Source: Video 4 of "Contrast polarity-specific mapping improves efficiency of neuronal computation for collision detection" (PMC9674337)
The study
The authors examine the lobula giant movement detector (LGMD), an identified neuron in the optic lobe of adult Schistocerca americana grasshoppers that responds to objects on a collision course. They use calcium imaging, electrophysiology, behaviour and modelling to study how it handles light and dark stimuli.

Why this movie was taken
It shows one LGMD, filled by iontophoresis with the calcium dye OGB-1, while the eye sees a simulated approaching black square on a white background. About 2 s after the approach, the screen returns abruptly to white. Grey level shows calculated dF/F (fluorescence change relative to pre-stimulus baseline), not raw fluorescence, so resting cell shape is largely removed. The upper-left inset shows the visual stimulus and is not tissue. In a companion movie of the same cell, dendritic field C is top right, in focus, and field A is near the centre. CCD wide-field imaging, 5 frames per second, played at real speed. Scale bar (bottom left) 100 µm.

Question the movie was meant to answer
Where in the neuron, when and how strongly does calcium fluorescence change during a dark approaching stimulus and after it disappears?

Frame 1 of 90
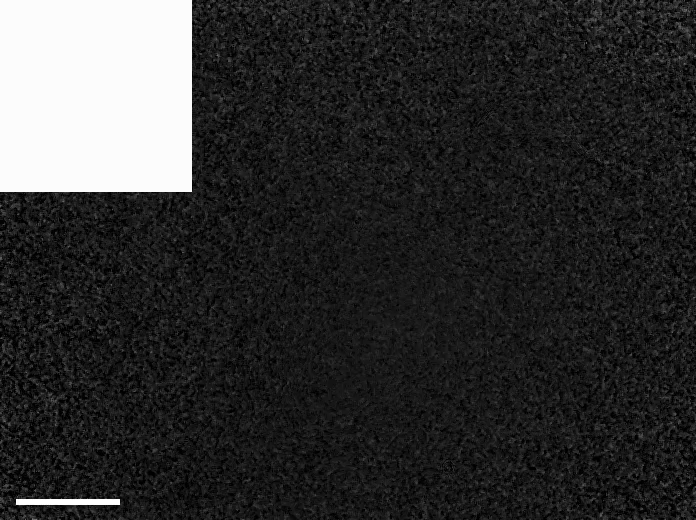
The LGMD is at rest, watching a blank white field with no approaching square yet. This single large neuron gathers signals from across the compound eye and, in earlier work, drives its partner the DCMD spike for spike, carrying the collision warning toward motor centres for jumping and flight. Its biggest dendritic field, A, receives retinotopically ordered excitation from columnar medulla neurons through cholinergic synapses; earlier work found that calcium enters this field only through their nicotinic receptors, whereas spikes open voltage-gated calcium channels near the spike initiation zone (PMC5997271). Fields B and C have classically been viewed as targets of non-retinotopic inhibition (PMC5947989).

As a dark square expands, its edges should recruit more and more OFF inputs, so an OGB-1 rise in field A would mainly report synapses, while a rise elsewhere could also report spikes or local channels. The return to white then tests the ON pathway, so one cell can show whether darkening and brightening act on the same dendrites.

For now no branch stands out in field A or field C, as expected when calcium sits near its pre-stimulus baseline. The blank map does not mean the cell is absent or silent: dF/F hides resting fluorescence, and the smoother grain near the centre probably marks where dye is bright. Weak or brief calcium signals could also be lost in the noise.

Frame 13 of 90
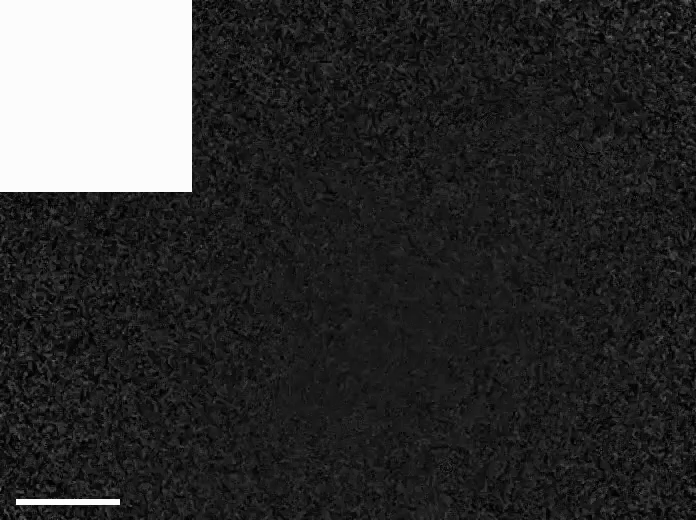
The LGMD stays at rest through about 2.4 s of unchanging white, and no dendrite in field A or C rises above the flicker between neighbouring frames. Steady light alone therefore does not produce a detectable calcium rise here. That fits other work in which the medulla inputs to the LGMD signal mainly changes in luminance, so with no edge darkening or brightening any facet's view, few synapses should be driven together.

The flat baseline also shows no large spontaneous calcium event and no obvious drift from bleaching or tissue movement, so a later structured rise could more safely be tied to the stimulus. The cell need not be electrically silent: scattered synaptic potentials or an occasional spike probably admit too little calcium to register at 5 frames per second.

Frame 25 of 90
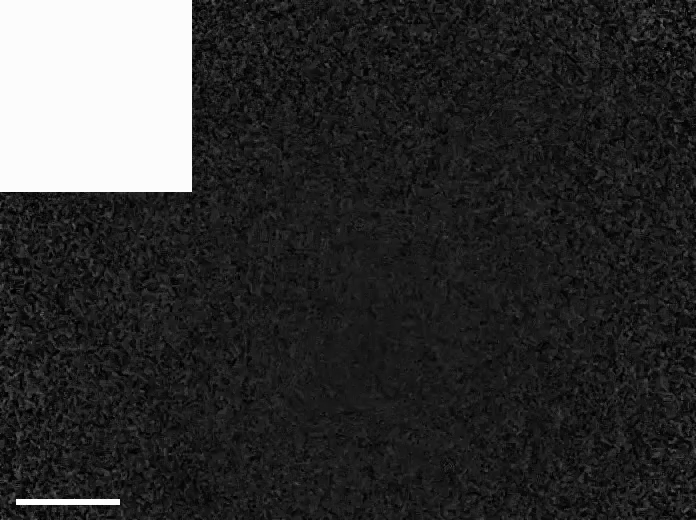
The LGMD is still at baseline after about 4.8 s, with no branch in field A or field C rising above the frame-to-frame flicker and the stimulus still blank white. Resting calcium has now held steady for roughly twice as long as at the last note. Calcium pumps and exchangers are therefore probably balancing whatever small entry comes from background synaptic input and occasional spikes, and neither dye filling nor illumination is driving a progressive calcium overload. A resting level that was already high but steady would not show, because dF/F is scaled to this same period.

The quiet also fits a detector that stays unresponsive to a static scene, which leaves its synapses and spike generator unadapted for an approach. This interval cannot show whether the medulla inputs are truly silent or only too sparse to detect, because inputs arriving singly on different branches would give small, local signals that wide-field imaging blurs away.

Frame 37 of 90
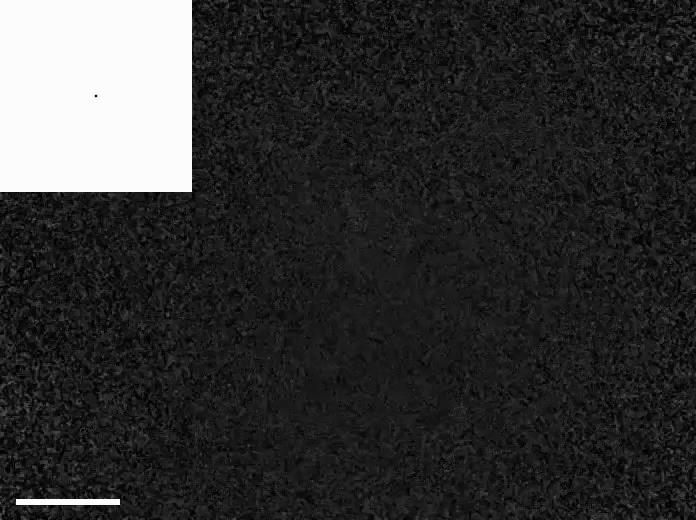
The approach has begun, but the LGMD has not yet answered with a calcium rise that OGB-1 can report. A small dark square is present by about 5.2 s and is only slightly larger at 7.2 s, while fields A and C show nothing beyond frame-to-frame flicker.

This lag fits the geometry of a collision course: an object approaching at constant speed barely grows on the retina while distant, then expands ever faster. At this stage its edges probably darken only a few facets, so few OFF inputs reach a small patch of field A, and slowly enough for calcium extrusion to keep pace. The square's appearance is itself a local darkening, and it too left no visible signal, so a small dark spot alone is not enough.

Earlier recordings show LGMD firing can begin well before collision, so weak synaptic potentials or a few spikes may already be occurring below this detection limit.

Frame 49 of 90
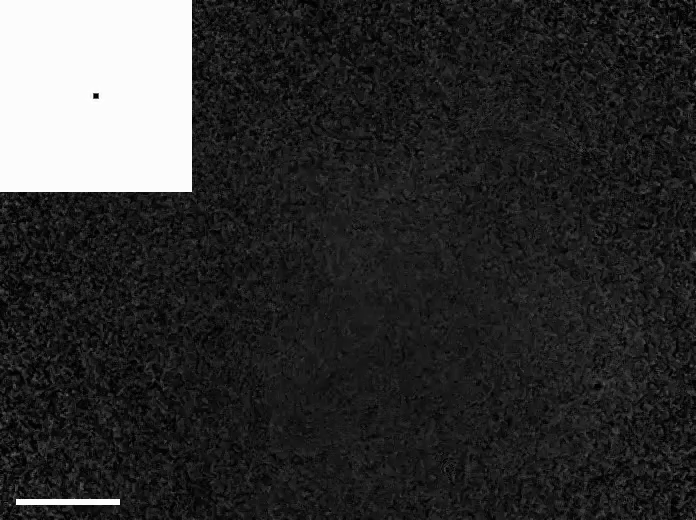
The LGMD is just beginning to answer, with a very faint calcium rise in one outlying part of field A at about 9.4 to 9.6 s. OGB-1 there lifts only slightly above the flicker, and field C shows no branch-like signal. A still fainter, diffuse lift near A's centre is too weak to call a response.

The square has widened about 2.3-fold since 7.2 s. For an object closing at constant speed, small angular size varies inversely with time to collision, so about 1.8 s remain and most of the expansion is still to come. The edges still cross few facets per second, yet OFF inputs to a small group of neighbouring branches now seem frequent enough for calcium to begin to build up between them.

In other work, calcium enters field A only through the nicotinic receptors of these inputs (PMC5997271), so the lift probably marks synapses serving the facets that face the square. HCN and inactivating potassium channels in these dendrites favour coherent, expanding input (PMC5947989), but they shape voltage rather than carry this calcium. The weak start most simply means sparse synaptic drive.

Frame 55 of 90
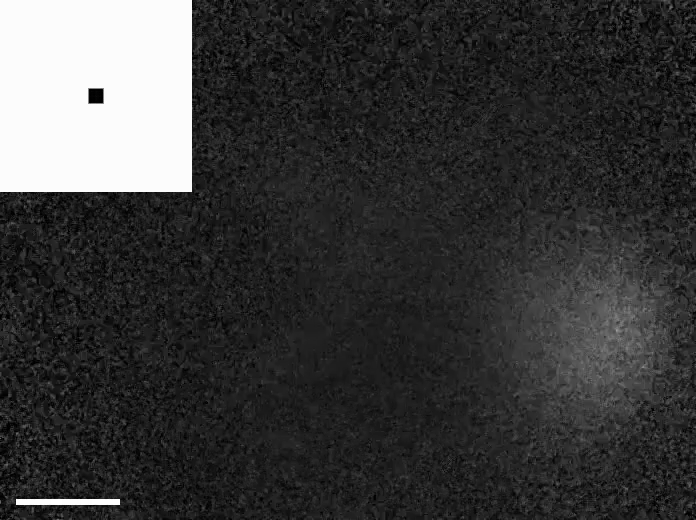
The LGMD now has a clear, localised dendritic calcium response to the approach. The faint lift seen at about 9.6 s becomes obvious by 9.8 to 10.0 s and grows roughly twelvefold by 10.8 s. It stays centred on one patch to the side of field A's centre, while field C's region remains near baseline. The patch probably belongs to outlying field A branches away from the focal plane, since it is a soft glow without resolvable dendrites; in the companion dark-dot movie of another LGMD, responses sweep along a crescent through the same part of field A.

The square widens about 2.8-fold in these 1.2 s, so its edges darken facets faster. Cholinergic OFF inputs probably now converge on neighbouring branches and admit calcium through their nicotinic receptors, the only route found in this field in other work (PMC5997271), faster than it is cleared. A fixed patch fits retinotopic input better than a uniform calcium rise driven by spikes throughout the cell, although bright resting dye could mute dF/F near the centre.

The growth rate implies roughly 0.7 s to collision, so the strongest drive is still ahead.

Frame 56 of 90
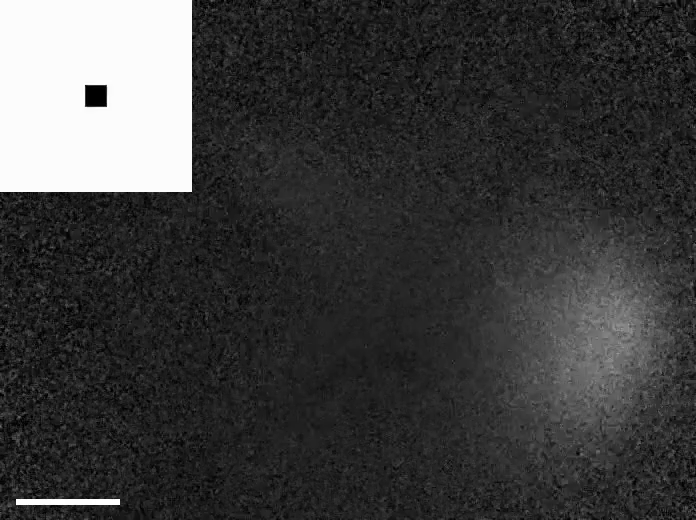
The LGMD's dendritic calcium response is strengthening quickly in the patch where it began. Between 10.8 and 11.0 s, OGB-1 dF/F there rises by about a third while its peak barely shifts and field C's region stays near baseline. Calcium entry is therefore still outpacing removal.

The square widens about 1.4-fold in this one 0.2 s step, so its edges are sweeping across more facets per second. The newest calcium entry already lies some 25 µm from the previous step's, along field A's outer branches and away from field C, as expected if retinotopic OFF inputs recruit branches next to those already active. The glow itself widens only slightly, and some of that may be scattered light from the same branches rising above the noise.

A very faint lift also appears on a dyed arm across from the patch, where field A seems to taper toward the trunk. It could mark wider synaptic recruitment or calcium entry driven by spikes, and one frame cannot establish which. The growth now implies roughly 0.5 s to collision.

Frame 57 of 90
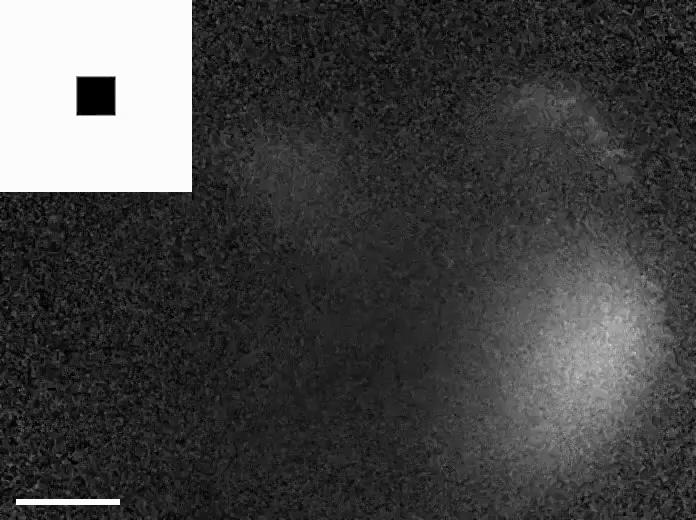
The LGMD's calcium response is no longer confined to its first patch: field C has now joined in at about 11.2 s. OGB-1 dF/F rises along a thin, curved band there, sharp enough to resemble branches because C is in focus. The original field A patch brightens by about 40% and lengthens along A's outer branches, away from field C, where the newest entry is concentrated.

The square widens about 1.8-fold in this 0.2 s, leaving roughly 0.25 s to collision, so far more OFF inputs should be converging on field A and onto branches not used before.

The faint lift on the tapering arm across from the patch has doubled in the same place, so it is real. That arm is probably the trunk leading toward the spike initiation zone, where in other work spikes open voltage-gated calcium channels (PMC5997271), so this signal may reflect firing; it could instead be field B.

Field C's rise is harder to explain by its classical inhibition, since chloride channels do not carry calcium. Depolarization or spikes spreading from field A may be opening voltage-gated calcium channels in C, or C may receive excitation of its own. Its later onset fits both, and 5 frames per second cannot separate them.

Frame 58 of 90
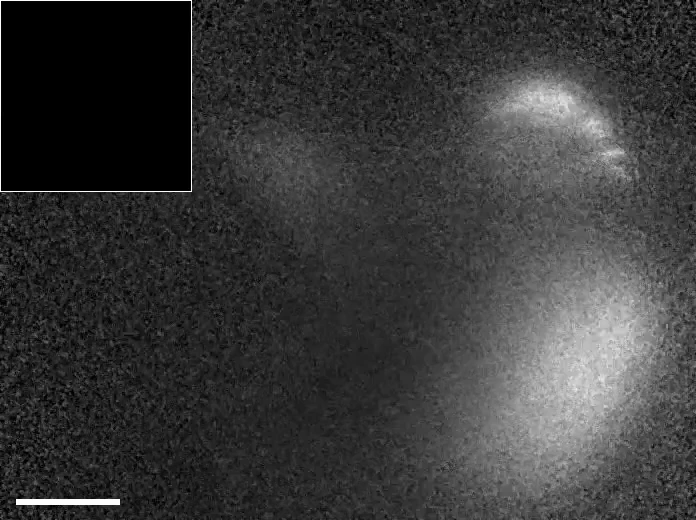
The LGMD has reached the simulated collision, and field C now shows the steepest calcium rise. By about 11.4 s the square has gone from roughly a fifth of the screen's width to filling it, and OGB-1 dF/F in field C jumps more than threefold, from faint to a bright arc with branch-like detail.

Field A is still rising too: its brightest point gains about a quarter and its summed signal nearly half. Most of the new entry lies along A's outer branches further from field C, about 100 µm from where it was concentrated at 10.8 s, so freshly darkened facets are probably recruiting neighbouring retinotopic branches in turn. The first branches gain proportionally less, which could reflect fatigue of synapses already used, dye nearing saturation, or the size-dependent inhibition of A's inputs described in other work (PMC5997271).

The probable trunk brightens by about two-thirds at the same time. Trunk and C rising together fits strong firing, with spikes or depolarization opening calcium channels in both, so a spike contribution to C cannot be excluded. Direct excitation of C by abrupt, widespread darkening would also fit. Sharp focus exaggerates C relative to blurred A, so their absolute strengths are not comparable.

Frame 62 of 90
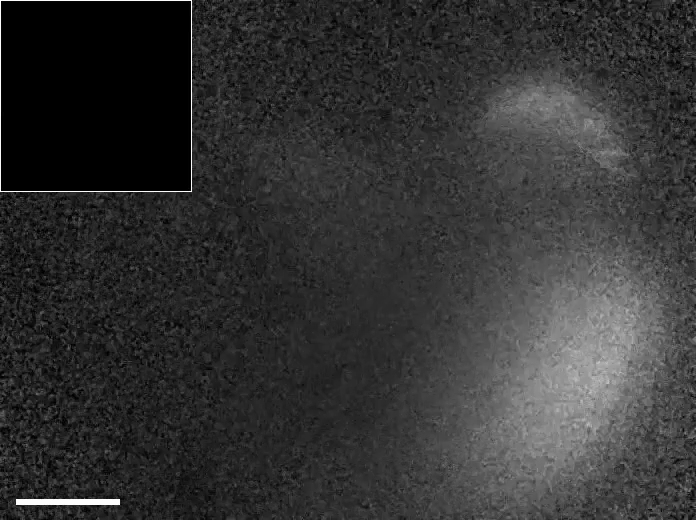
The LGMD is now recovering: calcium removal has overtaken entry although the screen stays fully dark. Between 11.4 and 12.2 s, OGB-1 dF/F in field C loses nearly half its rise, the main field A patch about a quarter, and the probable trunk about 60%. Darkness itself therefore does not sustain the response. With no edges still moving, the transient OFF inputs probably fall silent. Feedforward inhibition, known from other work to curtail firing, may hasten the fall wherever calcium depends on spikes, as is likely in the trunk; in field A its hyperpolarization would if anything increase calcium entry through receptors still open (PMC5997271).

Recovery is staggered. Field C, the trunk and A's first-recruited branches begin falling at once, while A's branches furthest from C reach their peak only at about 11.6 s, as expected for those activated last. A's slower fade could reflect this late or lingering input, dye closer to saturation, or slower clearance than in thin C branches, which have more membrane per volume. The active regions fade in place, so pumps, exchangers and local buffering probably matter more than calcium spreading between fields. Because OGB-1 binds calcium tightly, entry may have stopped sooner than the glow suggests.

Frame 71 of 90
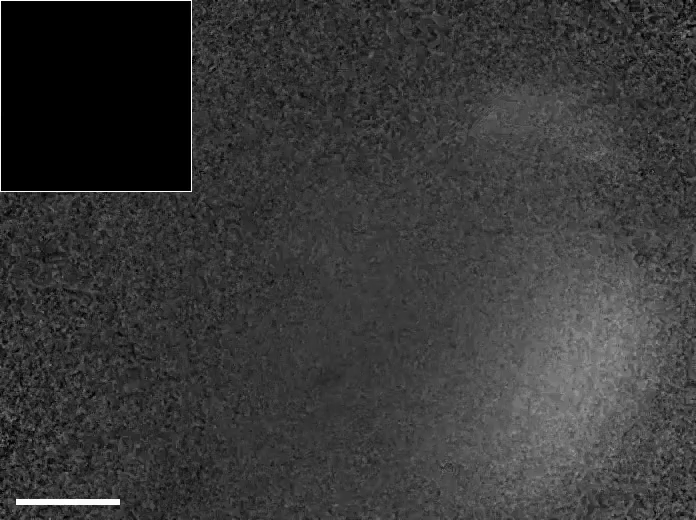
The LGMD is still clearing the calcium left by the approach, and continued darkness brings no second rise. From 12.2 to 14.0 s, OGB-1 dF/F in field C sinks to a faint trace of its arc, roughly a fifth of its peak, while field A's main patch loses about two-fifths of its remaining signal and stays the clearest active region. The probable trunk returns to its surroundings by about 13 s. All fade in place, without a glow moving between them, which again favours local pumping, exchange and buffering.

A's slow tail helps narrow the earlier explanations. Dye saturation could hold the peak, but once the signal is falling it should not by itself keep A slower than C. Slower extrusion from branches with less membrane per volume, a larger calcium load, or lingering weak input is therefore more likely. The slight lift near A's centre is matched by a rise across the whole field, including regions without dendrites, so it is drift rather than calcium.

The screen remains dark about 2.6 s after collision, with C almost reset but A still clearly elevated.

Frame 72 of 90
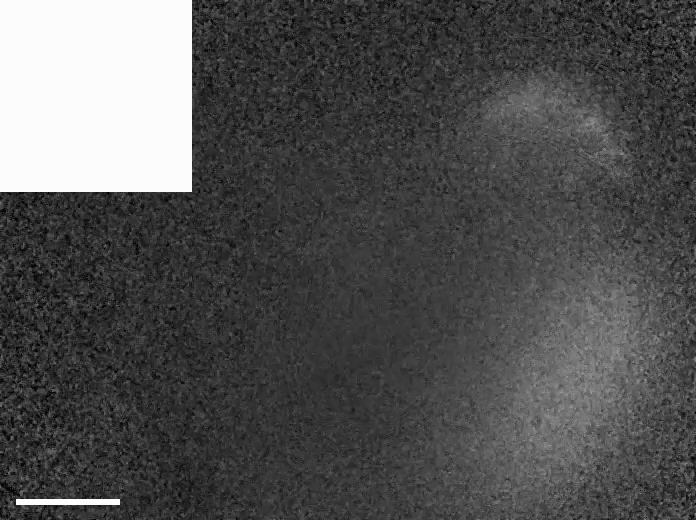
The LGMD answers the return of light with calcium entry into field C, and field A does not visibly join in. Within one 0.2 s step, as the screen turns white at about 14.2 s, OGB-1 dF/F rises again along C's arc with branch-like detail. A's main patch stays near its decaying level, and the probable trunk shows no clear rise. Stray screen light should not pick out one set of branches, and the rest of the field does not brighten.

Brightening and darkening therefore do not act equally on the same dendrites. During the approach, A rose first and C could have been following it; here C rises without a new A signal, so spread from A is a poor explanation. ON inputs probably excite C directly, through calcium-permeable receptors or by opening local calcium channels, which challenges the view of C as purely inhibitory and agrees with a recent account that gives C ON excitation alongside OFF inhibition (PMC11592146). Spikes entering calcium-channel-rich C branches are less likely without a trunk signal, but a few spikes could go undetected, and A's residual glow could hide a small rise.

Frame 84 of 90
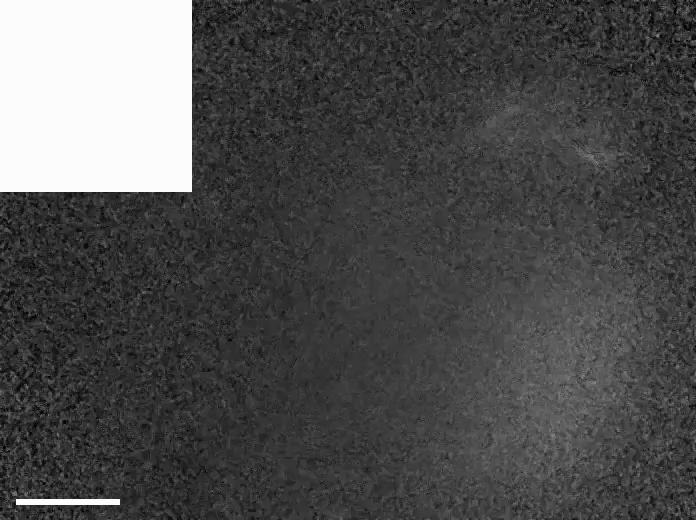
The LGMD's ON response proves brief and stays in field C, which is now recovering under steady light. OGB-1 dF/F along C's arc peaks at about 14.4 s, having gained roughly a third as much as it reached at collision, and is back to its level before the light by about 16.4 s. As with sustained darkness, the lit screen does not hold calcium up, so the inputs to C probably signal the luminance change itself.

Field A's main patch simply keeps fading, with no delayed rise. That strengthens the earlier reading that brightening excites C without comparable calcium entry into A, although a small signal could still hide in A's tail. The probable trunk shows no clear rise either, whereas in the companion white-approach movie of this cell it brightens together with C. So the return to white probably drove little firing, and C's rise here need not depend on spikes.

C does not recover evenly. A small spot at its end nearest A's patch stays near its ON-response level until about 16.0 s while the rest of the arc dims, and it remains visible at 16.6 s. This spot may be a thicker branch that clears calcium slowly, or a site of longer-lasting input. Its streaky edges mean slight tissue movement could also contribute.

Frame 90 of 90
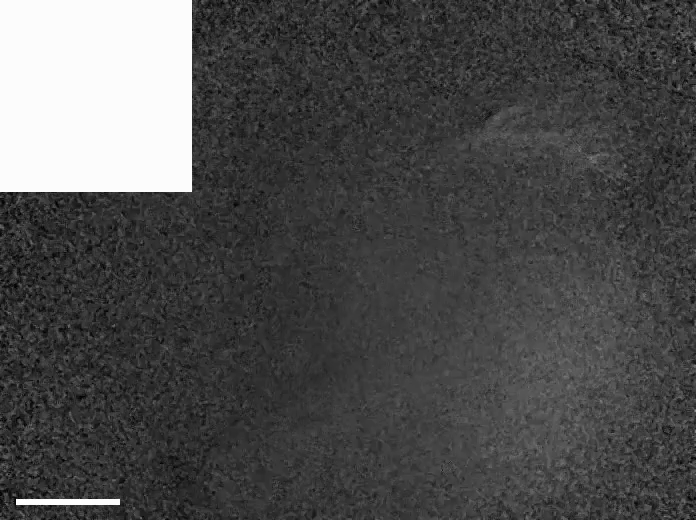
The LGMD is returning toward its calcium baseline under steady light, with no new response in either field. Field A's main patch fades slightly further between 16.6 and 17.8 s, yet it remains faintly raised, at about a quarter of its peak, more than 6 s after collision. Calcium in those branches is therefore still being cleared, or a slow background drift adds to the glow.

Field C shows crisp streaks at about 17.2 to 17.6 s that soften by 17.8 s, but bright edges are paired with dark ones, and another dark edge appears far from C. That pattern means a slight tissue shift, probably muscle or breathing movement, rather than renewed calcium entry; the overall signal from C keeps falling through it. The shift becomes apparent only from about 16.6 s, so it does not by itself explain the bright spot at C's end in the preceding two seconds.

Across the movie, the approach raised calcium in A and then C, with the probable trunk brightening too, whereas brightening visibly raised it only in C. Whether C's rise came from direct ON excitation or from spikes needs electrical recording or synaptic blockade.

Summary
The LGMD pools local luminance changes from across the eye and brings them together on separate dendritic fields. Over blank white (0 to about 5 s) and early slow expansion, OGB-1 reported no clear calcium rise. From about 9.4 to 9.6 s one patch of field A responded faintly and then grew in place until about 11.0 s. In the last 0.5 s new calcium entry moved roughly 100 µm along A's outer branches, away from field C, as expected if expanding edges recruit neighbouring retinotopic OFF inputs in turn. Field C joined at about 11.2 s and surged by 11.4 s, when the square filled the screen. A dyed arm that is probably the trunk brightened weakly as well.

During sustained darkness all declined in place, C faster than A, so the response followed change rather than darkness itself. When white returned at about 14.2 s, C responded again, peaked at about 14.4 s and faded, while A simply kept decaying and the trunk showed no clear rise. By 17.8 s A was still faintly raised.

In A, calcium probably enters through nicotinic receptors, the only route found there in other work (PMC5997271). In C it could enter through receptors, voltage-gated channels or both. Direct ON excitation of C is the simplest reading of its response to white; spike-driven entry remains possible, more so at collision.

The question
The movie answers this partly: where and when are clear, absolute strength is not. The approach raised calcium first in field A (faint by frame 49, clear by 55), then in C (frame 57), with C surging at collision (frame 58). Both declined in darkness (frames 62 and 71). After the square disappeared, C rose within one frame (frame 72), gained about a third of its collision rise, and was back to its level before the light by frame 84, with no visible new rise in A.

Strength is only relative, because no dF/F scale is given, A is blurred and C is in focus. A small ON signal could hide in A's tail, and a slow rise across the whole field adds to late signals. One cell and one trial at 5 frames per second cannot show consistency or millisecond order.

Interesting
First, field C loses its signal faster than A's patch after collision: nearly half against about a quarter in 0.8 s. C's branches may clear calcium faster, or A may receive late or lingering input; A's branches furthest from C peak one frame after the rest. The difference is clear here; its cause is uncertain. Matched calcium loads from injected current, imaged with a lower-affinity dye, would separate these.

Second, C rises more than threefold at collision while A's peak gains about a quarter and its summed signal about half. C may receive excitation from abrupt, widespread darkening, or spikes may open calcium channels there. I am fairly sure of the contrast, less so because focus differs. Driving spikes by current injection without visual input, while imaging C, would test the spike account.

Third, a weak signal on a tapering arm across from A's patch rises from about 11.0 s, peaks with C at 11.4 s and is gone by about 13 s. In the companion white-approach movie of this cell the same spot brightens with C while A barely responds, so it is unlikely to be an outlying part of A's OFF map. It is probably the trunk near the spike initiation zone, where spikes open calcium channels in other work (PMC5997271), though field B is possible. Its absence when white returned suggests that C's ON response came with little firing. I have moderate confidence. Recording spikes while imaging C and this arm would test it.

